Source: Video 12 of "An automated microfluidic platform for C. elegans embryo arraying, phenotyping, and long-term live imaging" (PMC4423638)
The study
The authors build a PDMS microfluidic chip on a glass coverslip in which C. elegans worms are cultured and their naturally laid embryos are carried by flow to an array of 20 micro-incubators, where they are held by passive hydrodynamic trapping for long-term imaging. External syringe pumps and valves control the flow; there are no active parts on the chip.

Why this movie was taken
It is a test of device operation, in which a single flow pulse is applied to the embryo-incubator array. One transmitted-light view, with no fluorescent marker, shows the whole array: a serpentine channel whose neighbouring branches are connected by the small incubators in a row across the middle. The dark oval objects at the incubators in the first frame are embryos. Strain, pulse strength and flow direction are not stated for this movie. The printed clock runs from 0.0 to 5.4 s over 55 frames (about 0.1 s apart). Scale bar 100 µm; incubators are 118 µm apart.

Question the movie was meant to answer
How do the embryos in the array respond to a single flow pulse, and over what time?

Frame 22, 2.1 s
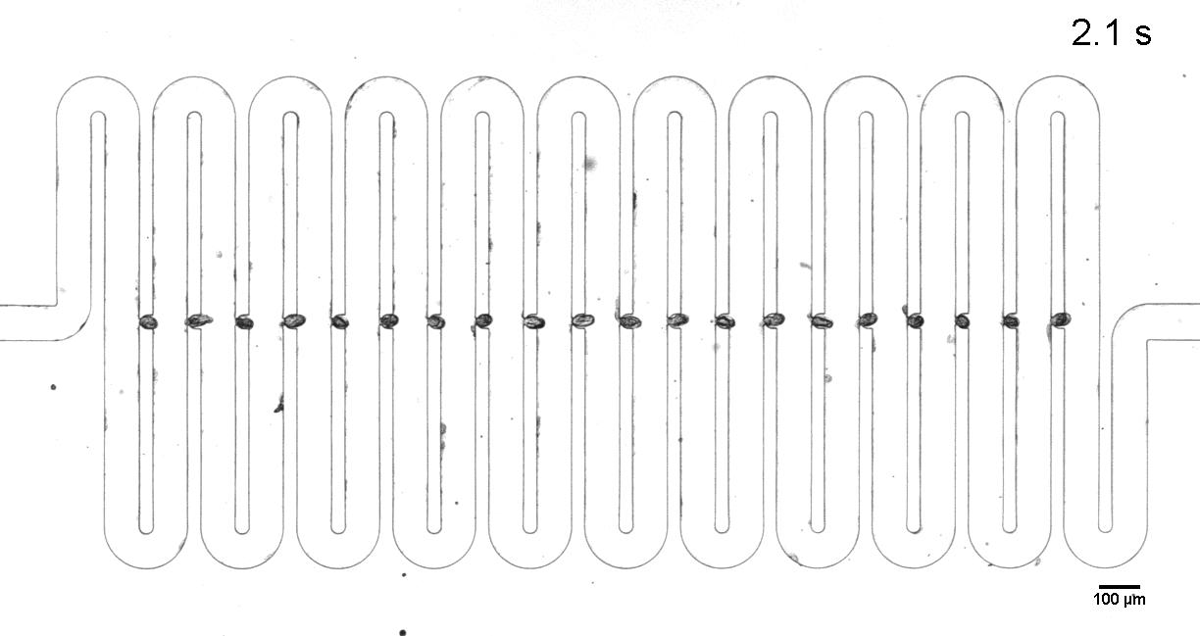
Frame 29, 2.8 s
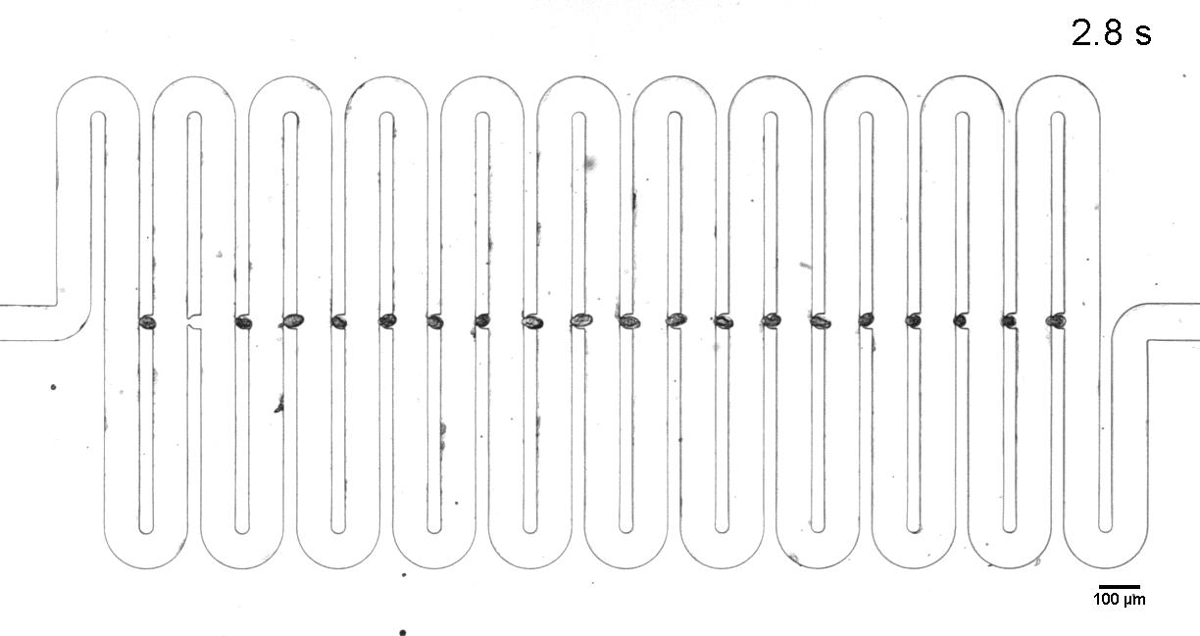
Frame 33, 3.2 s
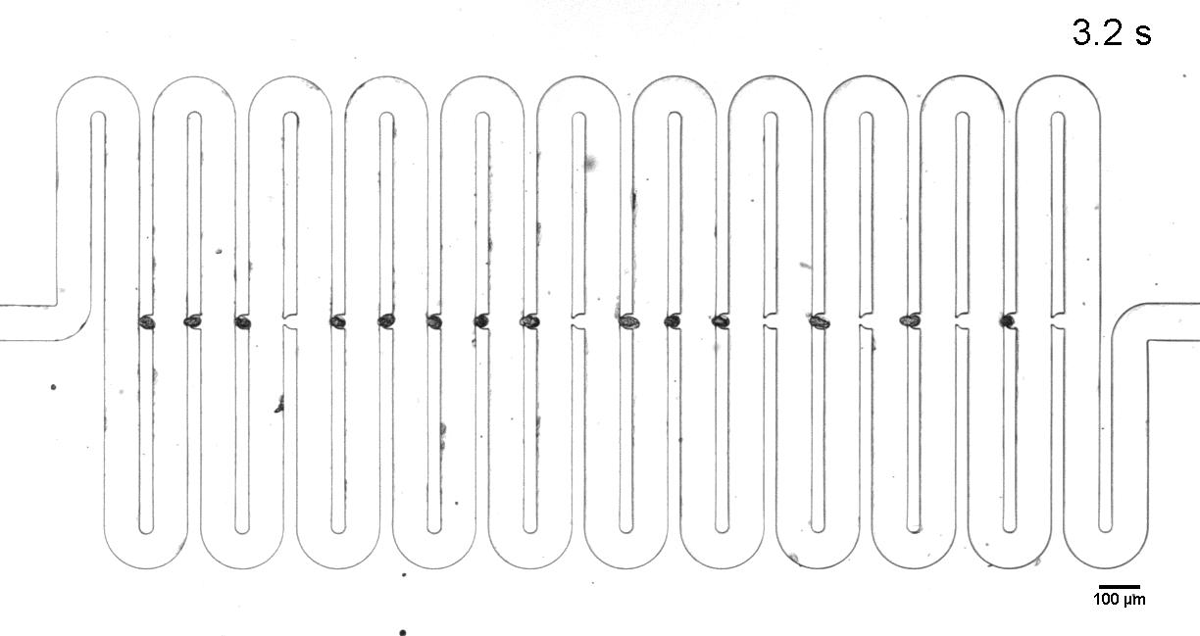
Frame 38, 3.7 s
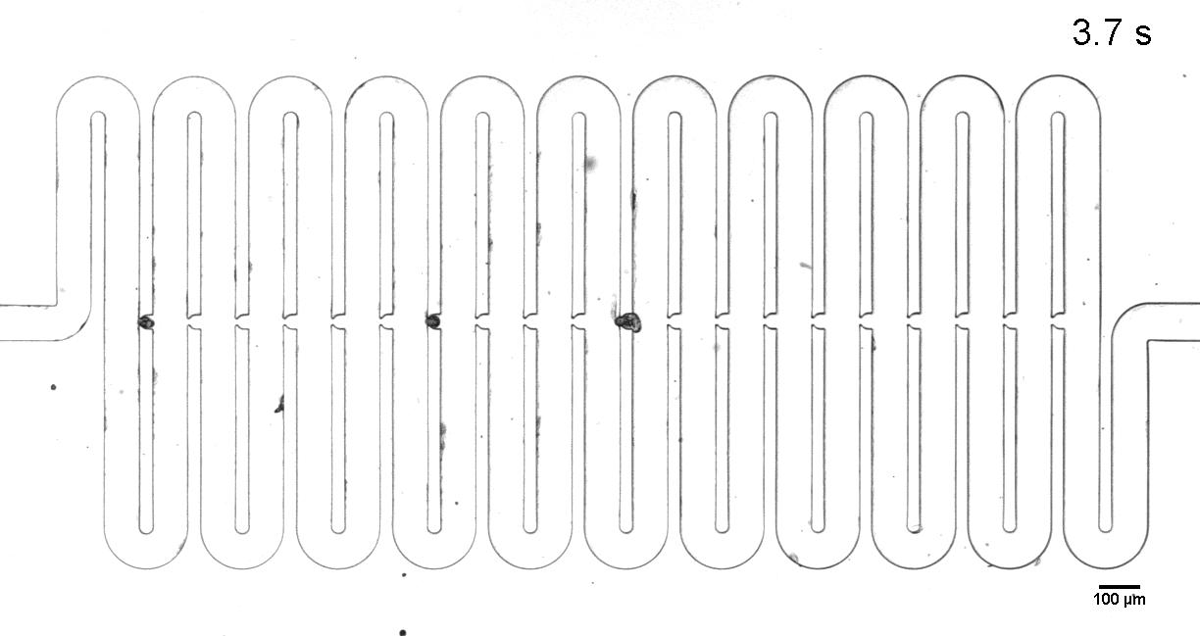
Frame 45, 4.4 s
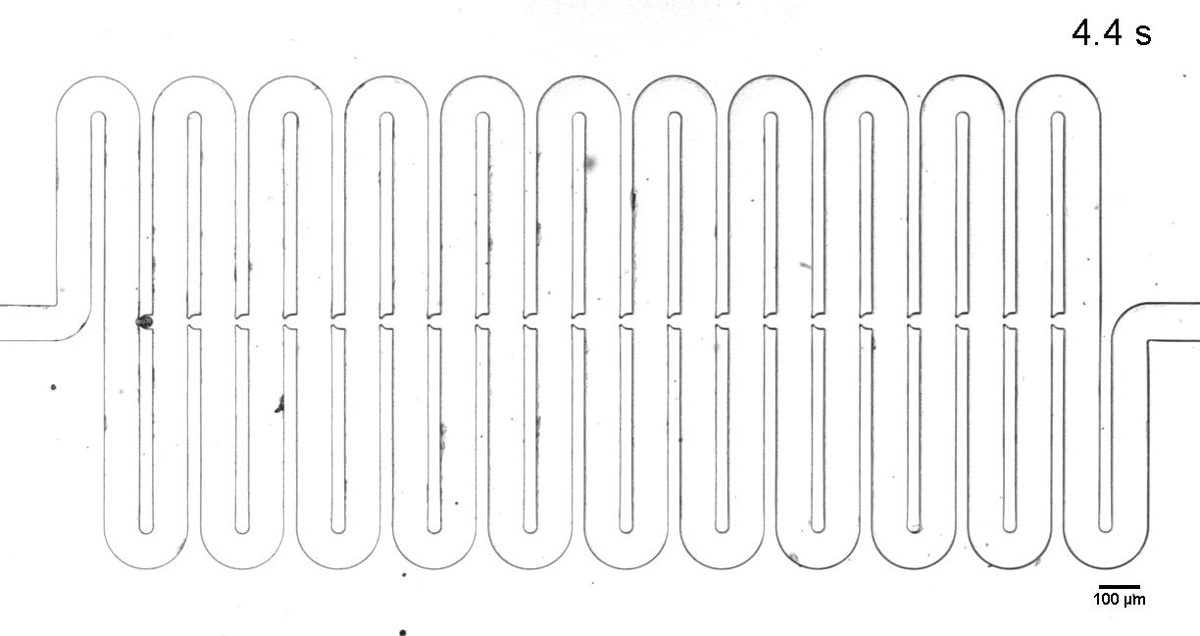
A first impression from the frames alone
Embryos that must have passed a narrow gap reappear as smooth, full-sized ovals within about 0.1–0.2 s. Seen: the elongated mass at the fifteenth site looks like two smooth ovals in contact. Inference: every embryo started in a trap, so any arriving embryo must have left an upstream incubator, most likely through a gap about half its width. If so, the shell and contents recovered an oval outline within one or two frames. This is more direct evidence of elastic, non-rupturing passage than the lack of fragments, although it does not show survival. Known: the eggshell is stiff but can be indented without rupture.

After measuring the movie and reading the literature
Squeezed worm embryos are caught again, still squashed
In one film, a strong flow pulse pushes worm embryos out of their traps and six emptied traps are seen to fill again with smooth, embryo-sized bodies, but these are already squashed into the new trap, so the film does not show that they regained a full, relaxed oval or survived.

The key test cannot be run: no embryo is seen free in a channel after leaving its trap (0 events), so this movie never shows a relaxed outline after passage. What it does show is re-capture. Six traps seen empty are later filled by smooth, embryo-sized bodies.

Each trap has a wide mouth on the right and a narrow drain on the left. Under the pulse embryos shorten, creep left, push a nose through the drain and vanish. All five embryos visible in Video 11 also deform and leave, but no trap refills there. At site 15, frame 34, the enlarged mass is two bodies: subtracting the previous frame leaves the resident unchanged and adds one smooth end. At site 11 the second body is a crescent, not an oval. Three further replacements are only suggested by position jumps, from a detector with at least two probable false positives in seven.

"Full-sized" is contradicted. The six refills are 48-56 um long, and five are shorter than the shortest of 15 embryos at the start (about 54 um). They resemble residents pressed into a drain.

Counting assigns an origin to two of six refills, unless an unseen embryo came from the inlet: 7 to 1 at frame 44, and 18 to 2 at frame 31. They disagree on rebound. The 18-to-2 pair goes from 56 um at rest to 38 um before expulsion and 49 um on arrival. The 7-to-1 pair goes from 46.8 to 47.7 um, and that embryo may itself have replaced an earlier one. Brightness does not match closely in either pair. Different loads in the two traps could explain the lengths without rebound. Drains measure wider at the right-hand end, 15-16 against 13-14 um, which may ease the squeeze, but there is no resting reference.

Supplementary Note 3 already states that high pressure squeezes embryos through the drain and that a 5-10 uL/s pulse expels them; Figs 1, 2 and SI3 add geometry and indented embryos. Re-capture and outlines afterwards are not described in what I read. Indentation work shows the C. elegans shell bears load before puncture, and mouse zygotes develop normally after constrictions.

Conclusion, for this movie only: coherent passage and re-capture are very likely and mostly ordinary. Partial rebound rests on one pair of two. Full recovery, intact shell and survival are untested. High-speed imaging of one passage, then dye exclusion and hatching, would decide.

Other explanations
1. Newcomers from the inlet (about 5%): against, every refill follows upstream losses, occupancy otherwise only falls (20 to 0), none arrives after frame 44. Not excluded, because embryos in flight are invisible.
2. Exit by the wide mouth, unsqueezed (about 3%): against, leftward advance and nose in the drain; paper's statement. For: no crossing is resolved.
3. Site 15 is one stretched embryo or debris (about 3%): against, unchanged resident outline. The second body's hidden part cannot be measured.
4. Drain widened by pressure, reducing the squeeze: possible. Empty drains measure 5.2-5.9 px (13-14 um) on the left and 6.1-6.7 px (15-16 um) on the right; no resting reference, so casting or optics could explain it.
5. Length change reflects different load or different embryos, not rebound: about 45%, and the 7-to-1 pair favours it.
6. Arrivals dead or leaky: cannot tell at 2.46 um/px.

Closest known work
Nearest: PMC4423638 (source, opened): same movie; squeezing through the drain and expulsion are stated. Left as new: six seen re-captures and the outline sizes on arrival. PMC7196560 (opened): indentation of living C. elegans eggs, shell modulus 0.12 GPa, puncture at 49 +/- 13 uN, repeated loading before puncture; local indentation, not whole passage. PMC11838009 (opened): mouse oocytes and zygotes recover after constrictions, zygotes reaching blastocyst like controls; other species, and includes the viability test missing here. PMC5980161, PMC9943735, PMC8433184 (opened by keyword): C. elegans embryo trap devices; no post-squeeze shape in passages read. PMC5605504 (listing only, not opened): elastic microcapsules through constrictions.

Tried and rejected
Search for free embryos: none, while the same filter responds to trapped ones. First crops missed the trap row, redone. First Video 11 occupancy used wrong positions, redone and checked by eye. Isolating the second body at sites 11 and 15 failed: masks merge or cover only the exposed part. Hand-over chain for 18 to 2: no sign at frames 29-31, though lengths at sites 14 and 20 drop at frame 29, probably segmentation or debris. Texture identity inconclusive: core brightness 63-67 at site 7 against 81-85 at site 1 on arrival, and 65 at site 18 against 79 at site 2. Jump detector for hidden replacements gave at least 2 probable false positives in 7.

